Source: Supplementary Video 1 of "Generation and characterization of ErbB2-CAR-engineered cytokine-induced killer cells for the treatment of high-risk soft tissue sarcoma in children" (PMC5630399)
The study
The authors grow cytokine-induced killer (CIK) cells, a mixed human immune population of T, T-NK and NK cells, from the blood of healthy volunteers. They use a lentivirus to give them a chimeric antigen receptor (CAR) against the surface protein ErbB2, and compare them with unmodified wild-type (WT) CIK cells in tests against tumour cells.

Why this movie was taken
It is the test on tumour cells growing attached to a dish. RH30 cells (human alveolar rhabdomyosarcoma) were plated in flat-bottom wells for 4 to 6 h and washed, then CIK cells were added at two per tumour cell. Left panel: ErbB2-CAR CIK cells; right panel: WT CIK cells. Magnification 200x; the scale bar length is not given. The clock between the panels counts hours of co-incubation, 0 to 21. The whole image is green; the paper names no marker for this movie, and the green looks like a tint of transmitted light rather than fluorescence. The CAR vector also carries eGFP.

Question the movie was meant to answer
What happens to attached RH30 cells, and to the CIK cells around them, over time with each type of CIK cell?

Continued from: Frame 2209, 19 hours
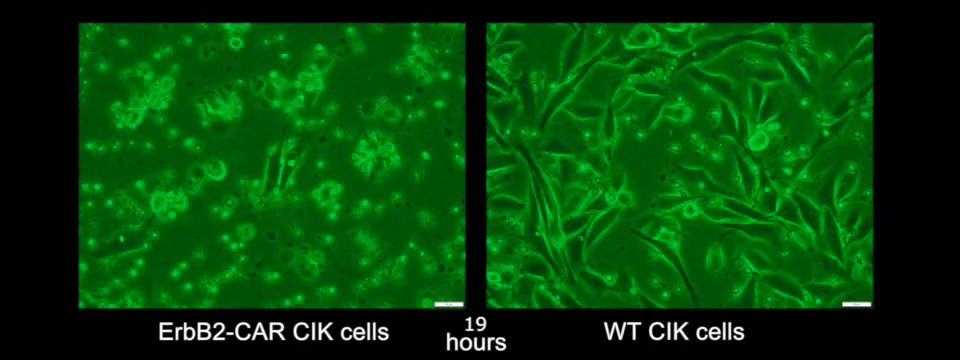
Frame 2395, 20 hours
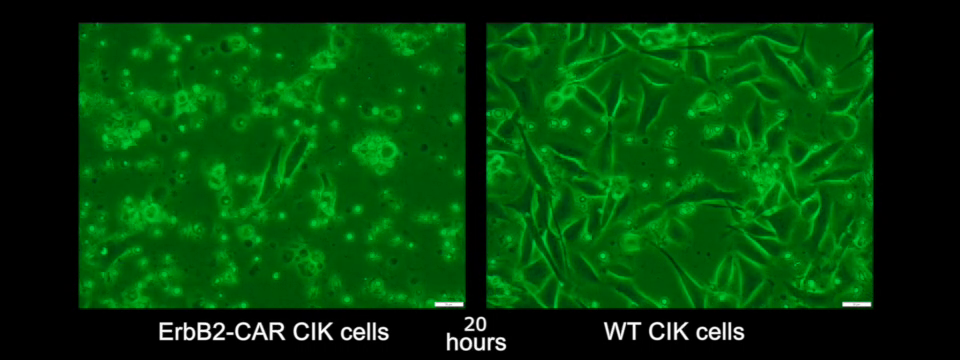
CAR CIK cells still hold rounded RH30 cells in clumps, but the anchored survivors are tough. The paired central spindles lengthen again and stay sharp-edged, so last hour's shortening was not steady adhesion failure. Below them, the knobbly cluster gives way to a narrow body with a dark, pointed process and lymphocytes at its base, probably the detached neighbour extending again. The lower-left cell widens, with one clear edge, and keeps its place. At the upper left, a smooth, round body, probably RH30, stands out at a clump's edge, then loses its rim as the clump becomes granular, through breakup or lymphocyte cover. A larger round body also shows inside the right-hand rosette, so that clump probably surrounds a tumour cell rather than being lymphocytes alone.

In the WT well, two spheres at the top divide into a row of four, and another at the upper left rounds up and later splits, so RH30 keeps proliferating. The upper-right sphere instead gives way to a granular cluster of small cells, favouring local CIK attack over mitosis, while the spindles around it remain spread.

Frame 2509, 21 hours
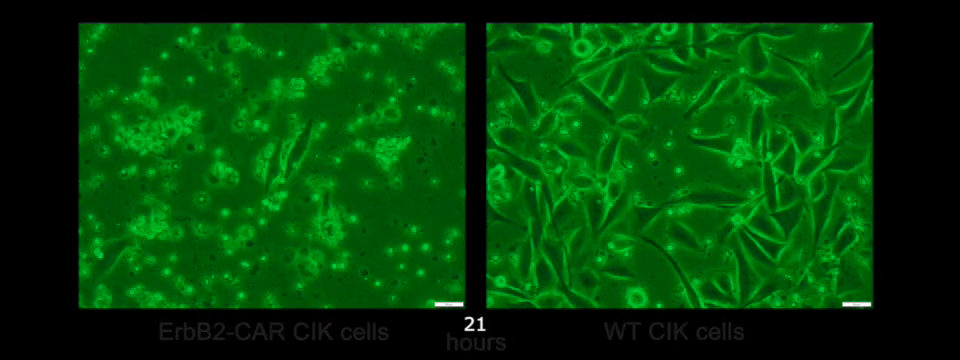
CAR CIK cells end the movie still pressing on the few anchored RH30 cells, and the central pair changes shape under them. Its left-hand member shortens and bows outward as small cells mass at its base, then ends as a ragged strip with lymphocytes along it. Its adhesions are probably giving way, though its partner stays extended. Two rounded, probably tumour, cells lose their clear rims as lymphocytes close over them, one at the lower left, one beside the pair; breakup or cover would look alike. The wide lower-left cell keeps its place with a clump against it, and the narrow body below the pair still points a dark process out of its lymphocytes. Adherent RH30 is thus down to about four recognisable cells, not cleared.

In the WT well, the upper-left round cells give way to flattened ones, and new smooth spheres at the top and bottom suggest further mitotic entry. The right-hand granular cluster shrinks while surrounding spindles persist, so any WT killing stays local and growth outpaces it. Loss of adherent cells separates the wells, although death itself was never labelled.

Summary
CIK cells kill by touch: in other work, a synapse delivers perforin and granzymes, triggered by NK-type receptors or, in CAR cells, also by ErbB2. At hour 0, RH30 cells were spread and anchored in both wells. CAR CIK cells massed on them within the first hour, when isolated small cells fell about threefold, against a quarter with WT cells. By hour 5 most targets were rounded or buried in clumps. These clumps moved, loosened and repacked, and attack was not promptly lethal: one RH30 cell faded and recovered under contact, and RH30 cells still divided around hours 1, 3, 7, 9-10 and probably 11. Some daughters re-spread. Loss of anchorage nevertheless outpaced replacement, once abruptly, when a central spindle let go within about 3 minutes at hour 11. By hour 16 few adherent cells remained, and by hour 21 about four did: a central pair, a narrow cell below it and a wide lower-left cell. In the WT well, many RH30 cells were rounded at hours 5-9, partly through mitosis, but divisions continued, daughters mostly re-spread, and by hour 16 aligned spindles dominated. By hour 21 they filled much of the field.

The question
The movie answers partly: clearly for attachment, not for death. With CAR CIK cells, RH30 lost nearly all its adherent cells, and the area covered by cells of either kind fell from about 66% to 44%; lymphocytes clustered early, with a fairly steady number of single ones afterwards. With WT CIK cells, RH30 stayed attached and grew denser, covered area rose from about 52% to 70%, and lymphocytes remained mostly single, with local clusters and perhaps occasional killing (hours 14-16, 20-21). Without a death marker, cells lost from view may have lysed, detached or been covered. The CAR field also started more crowded with small cells, each condition is one field, and no tumour-only or irrelevant-CAR control is shown, so ErbB2 dependence is inferred.

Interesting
RH30 cells finish mitosis under CAR attack, but their daughters fare differently: one pair was buried and later probably lost, one probably became granular, one spread into joined spindles of which the lower broke up, and a lower-left group stayed spread for hours. Division is well supported; a vulnerable re-adhesion window is a guess. Tracking daughters with a histone reporter and a caspase or membrane-integrity dye, with and without CIK cells, would test it.

The late central RH30 pair repeatedly shortened and recovered, still holding at hour 21. It is not the earlier pair unchanged, since one of those spindles detached at hour 11, and identities before then are uncertain. Low ErbB2, strong adhesion or membrane repair could protect survivors, or nearby killers may be exhausted. In other solid tumours, killing needs several hits close together and sublethal damage is reversible (PMC8410835), which would fit fading and recovery here. Survivors could be stained for ErbB2 and re-challenged with fresh CAR cells.

CAR clumps travel, fuse and disperse, so they are not simply fixed synapses. I am confident of the movement, but not whether LFA-1-mediated lymphocyte adhesion aids killing or wastes killers. Separate labelling of both populations, LFA-1 blockade and ErbB2-negative targets would distinguish these.

